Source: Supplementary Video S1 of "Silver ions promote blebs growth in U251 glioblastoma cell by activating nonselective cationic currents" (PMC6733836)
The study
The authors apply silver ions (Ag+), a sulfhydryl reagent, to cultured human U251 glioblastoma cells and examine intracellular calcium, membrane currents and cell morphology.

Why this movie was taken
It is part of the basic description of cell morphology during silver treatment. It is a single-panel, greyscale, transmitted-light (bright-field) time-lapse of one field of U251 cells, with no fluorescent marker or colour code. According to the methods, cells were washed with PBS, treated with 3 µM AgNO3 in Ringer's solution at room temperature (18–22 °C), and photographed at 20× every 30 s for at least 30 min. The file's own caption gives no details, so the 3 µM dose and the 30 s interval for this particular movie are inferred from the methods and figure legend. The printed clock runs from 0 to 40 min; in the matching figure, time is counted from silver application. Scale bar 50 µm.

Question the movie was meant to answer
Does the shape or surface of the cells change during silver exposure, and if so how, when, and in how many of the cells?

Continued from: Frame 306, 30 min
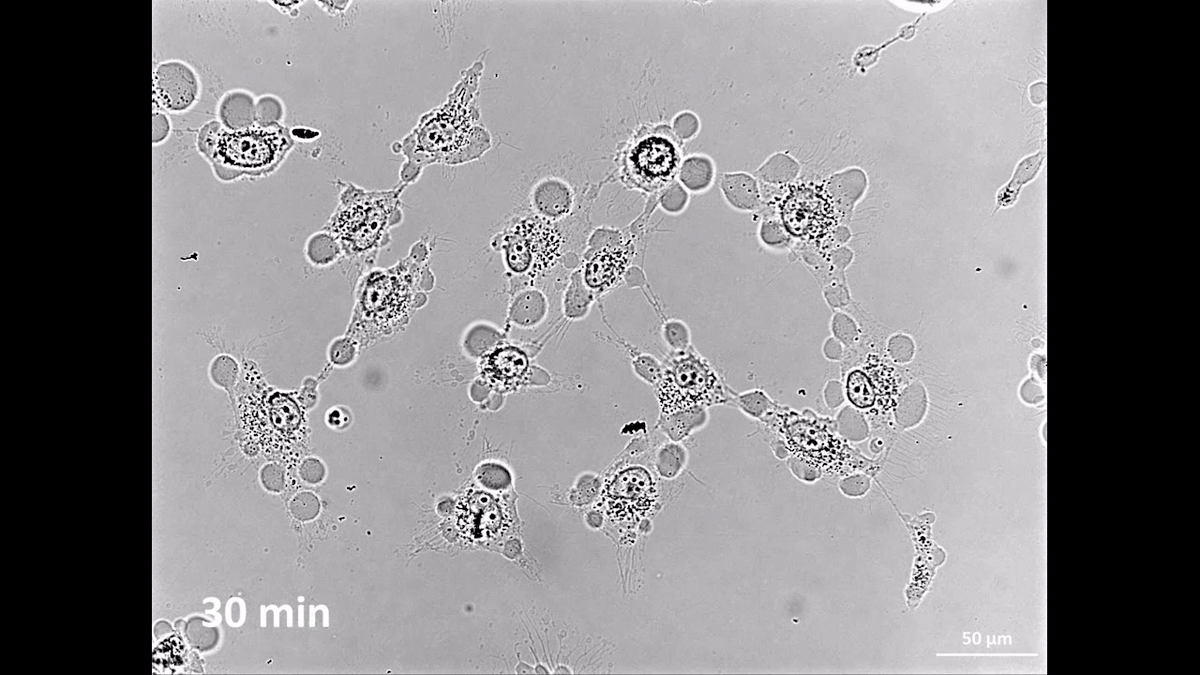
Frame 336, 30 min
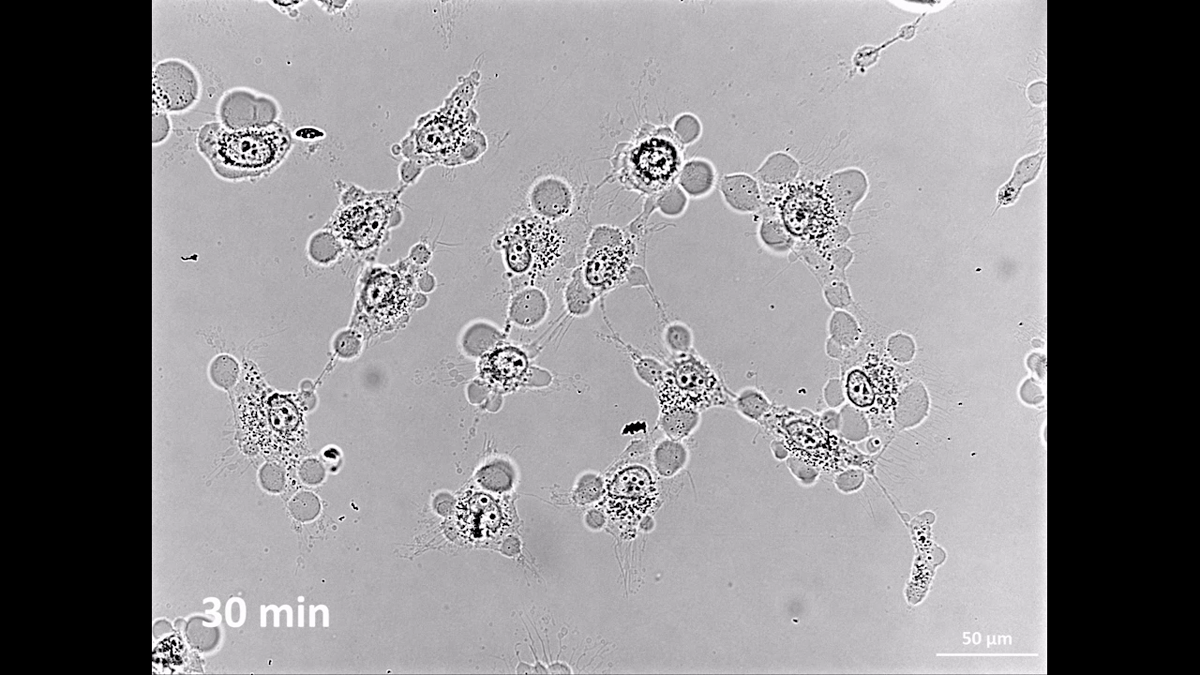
Blebs on the upper-left cell are now coalescing. Its two upper blebs stay separate for most of the interval, then late on they join into one broad lobe with only a faint line between them, while the scalloped margin below smooths out. This supports the earlier idea that small bulges merge: where membrane has little cortex beneath it, the narrow attachment between neighbouring blebs can peel away and let them share one cavity. Overlap of two intact blebs remains possible, since the line persists.

Elsewhere slow contraction continues. The upper chain cell draws in its tapered tip and its side lobe rounds up, and the third chain cell's flat marginal lobes become distinct spheres, as does the lobe beneath the central cell. The plateau I described is therefore only approximate: outlines still reshape without much obvious swelling.

The granule-containing body comes to rest beside the lower-left cell's blebs, without visible effect. Nuclei remain outlined, and no cell bursts.

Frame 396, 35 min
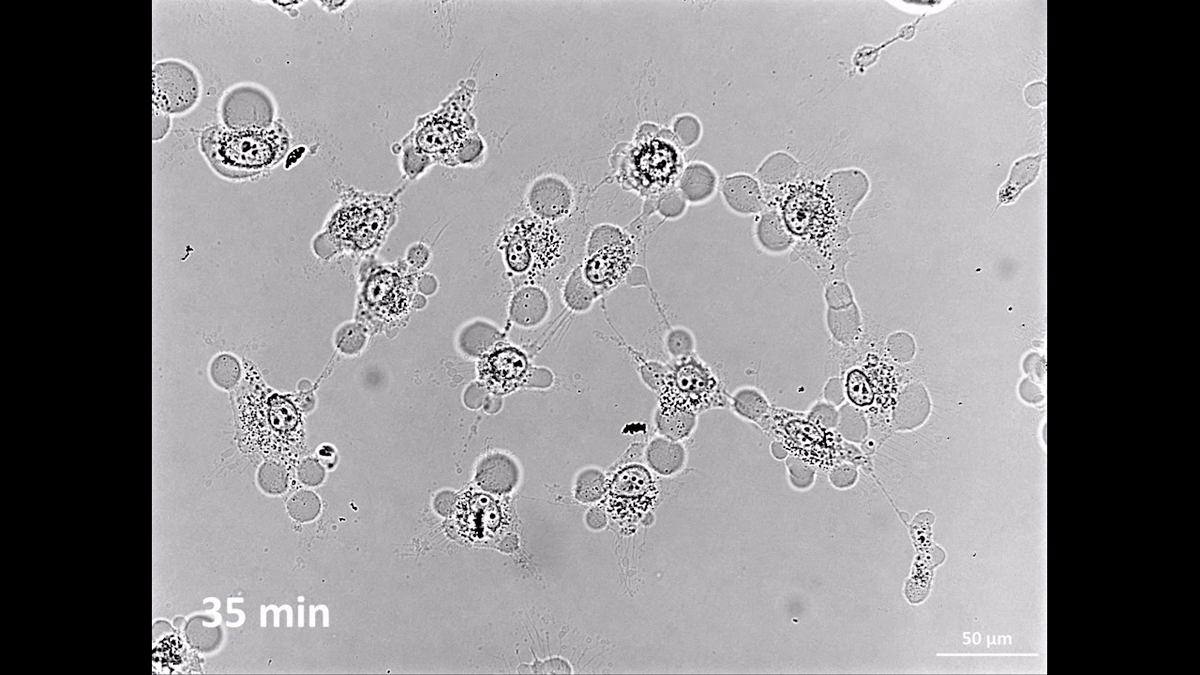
Coalescence advances on the upper-left cell: the cleft between its two joined blebs fills in until their outline is one smooth dome by about 37 min. A faint line persists inside the dome, like the seam kept in the compact cell's large bleb, and may be residual cortex or a membrane fold. A single smooth outline makes simple overlap of two intact blebs unlikely; the membrane attachment between them probably peeled away.

Blebs along the process linking the flat cell beside the compact one to the very flat cell behave differently. Two broad lobes press together at about 34.5 min across a sharp shared wall that does not open, while a small bleb beside them flattens away. Contact alone therefore does not ensure merger; these lobes may belong to different cells.

Contraction continues in the chain. The upper cell narrows and the lobe beside its tether thickens into a fuller bleb. The middle cell's sphere holds at about 14 to 15 µm until 39 min, then within one half-minute step becomes smaller and broadly joined to the granular body. It may be draining back as the cortex recovers, its neck may have opened, or the contracting body may be drawing over it.

The compact cell's upper rim gains clearer blebs, so bleb formation has not stopped. Most large blebs barely change, nuclei remain outlined and no cell bursts.

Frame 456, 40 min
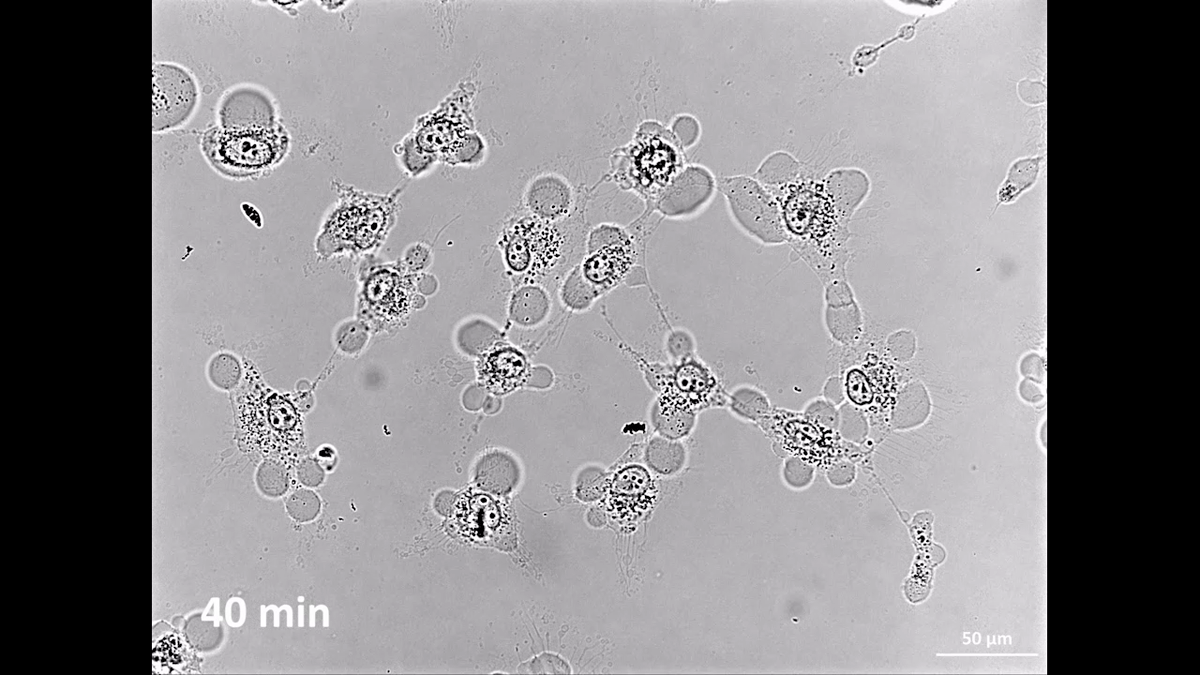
Bleb coalescence is now the main change, recurring in separate cells while most other blebs hold steady. On the flat cell beside the compact one, the two blebs nearest the compact cell open into a single broad lobe within half a minute, at about 40 min. A cell cut by the left field edge gains one large dome where two blebs sat, at about 41 min. The compact cell's two lower blebs join from about 41.5 min and slowly open into an elongated one. Membrane with little cortex probably peels away between neighbours, letting cytosol redistribute, so a larger bleb need not mean much new water entry.

The middle chain cell shows a different outcome: its shrinking sphere is a small, angular, ragged-edged lobe by about 41 min and then holds. Loss within about two minutes, after some twenty minutes of swelling, could mean that the neck peeled open and the contents re-entered the cell body, much as neighbouring blebs merge. Cortical recovery may contribute and a local leak is possible.

At about 45 min, nearly every cell fully in view is contracted and blebbed. Nuclei remain outlined and no attached cell visibly bursts, but bright-field cannot establish viability, and there is no untreated control here.

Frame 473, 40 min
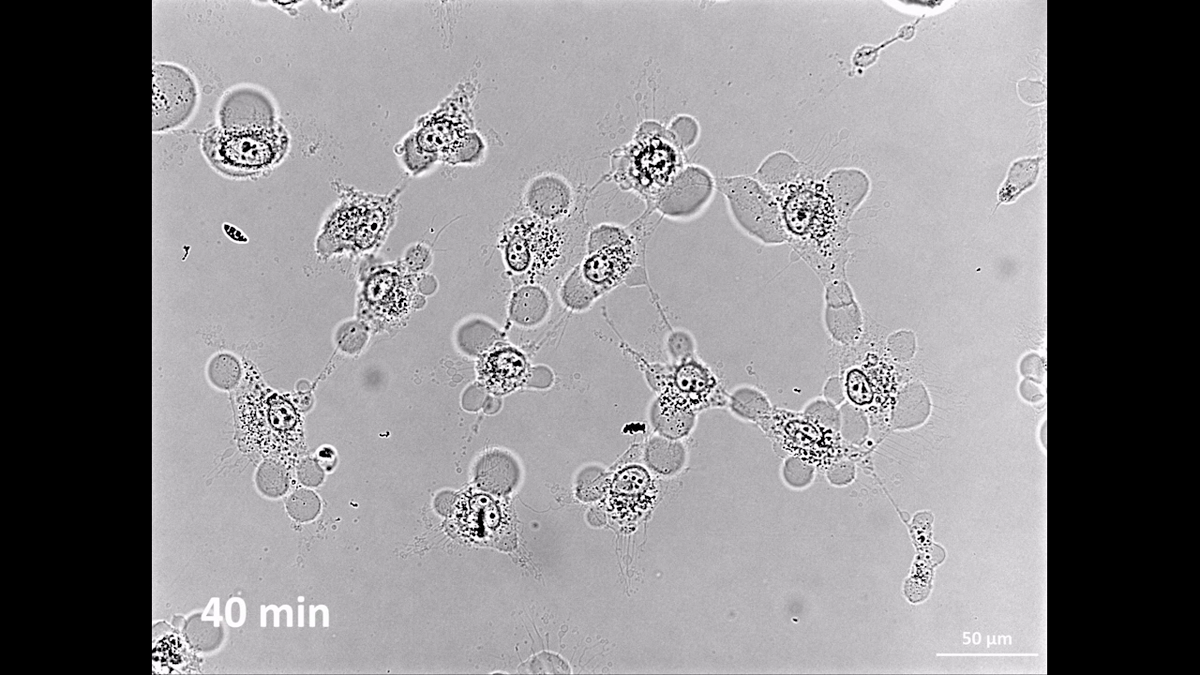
The cells hold their contracted, blebbed shape over this final minute and a half, with no new bleb, merger or retraction that stands out. The compact cell's merged lower bleb loses the last of its notch and becomes a smoother oval, so the joined membrane is still relaxing under pressure. The upper-left cell keeps its single dome, and the lower-left cell its cluster of rounded blebs. The middle chain cell's ragged lobe neither refills nor disappears, so what is left of its former sphere is at least briefly stable.

Cytoplasmic pressure is probably now nearly balanced by membrane tension and whatever cortex remains, with little net water entry. The blebs' persistence still suggests poor cortical repair, but so brief a pause cannot separate a true endpoint from a lull between slow coalescence events. Retraction fibres and the tethers between cells also remain, so contraction has not fully detached the cells. Nuclei stay outlined and no attached cell visibly bursts; that argues against widespread lysis, not against loss of viability.

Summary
U251 cells normally balance cytoplasmic pressure and myosin tension against an actin cortex tethered to the membrane and adhesions to the substrate. During silver exposure, that balance fails. At 0 min the cells are spread, with only small knobs on some tips. From about 3 min margins retract, leaving retraction fibres. At about 7.5 min blebs rise abruptly on the upper-left and compact cells, then within half a minute on the flat cell beside them. Between 10 and 20 min blebbing spreads with cell-specific delays, small neighbouring blebs merge, and the very flat cell's lamella collapses. By 30 min contraction is slower and many bleb outlines change little; from about 32 to 45 min large neighbouring blebs merge. Most large blebs outlast normal bleb cycles, which end in retraction over one to two minutes [PMC4632591], so poor cortical repair is likely. Calcium-driven contraction, damage to membrane–cortex links and water entry could each contribute, but none is measured here. In U251 cells given silver nanoparticles, calcium-free solution inhibits blebbing and the thiol cysteine prevents it [PMC13186830], which makes calcium entry a strong candidate. Nuclei stay outlined and no attached cell visibly bursts, which does not establish survival.

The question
Yes. The cells lose their lamellae, contract and form large, smooth blebs. The movie answers what changes and when clearly, and how many cells fairly well. The 0 min frame shows none of these blebs; just before 10 min about three fully visible cells carry large ones while others have marginal beads. By 20 min most do, and by 30 min essentially all of about fifteen large cells are affected. The clock label changes only every 5 min and the recording runs to about 47 min. By its end the middle chain cell has lost its sphere but remains contracted. Counts are approximate because some cells are cut off or overlap. Attribution to silver is only partial: there is no untreated control, and washing and cooling were not separated from treatment.

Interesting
Neighbouring large blebs merge on four cells between about 32 and 45 min, while granules stay mostly in the cell body. Faint seams persist inside some merged blebs, yet two lobes between the flat cells press together without opening. Three of these mergers and the loss of the middle chain cell's sphere start between about 39.5 and 41.5 min; that could be chance or a shared disturbance. Membrane–cortex links may peel away between cytosol-filled blebs. Merging is clear; the mechanism is moderately likely. Imaging membrane, F-actin and ezrin together, with a cytosolic dye, would test it.

The middle chain cell's sphere grows from about 8 to nearly 15 µm between 14 and 31 min, then shrinks to a ragged lobe within about two minutes near 40 min. Its neck may have opened into the cell body; cortical recovery, drainage or a leak could also explain it. The loss is clear, its cause uncertain. LifeAct with a membrane-impermeant dye would distinguish these, and silver washout with a thiol chelator would test reversibility.

The two flattest cells' nuclei are darker-edged by 20 min than at 0 min, and their outlines cover roughly a quarter less area. Nuclei may round up as flattening tension is lost, or lose volume or condense. I am fairly sure of the smaller outline, not of volume loss. Confocal nuclear volumes, a chromatin marker and myosin inhibition would separate these.

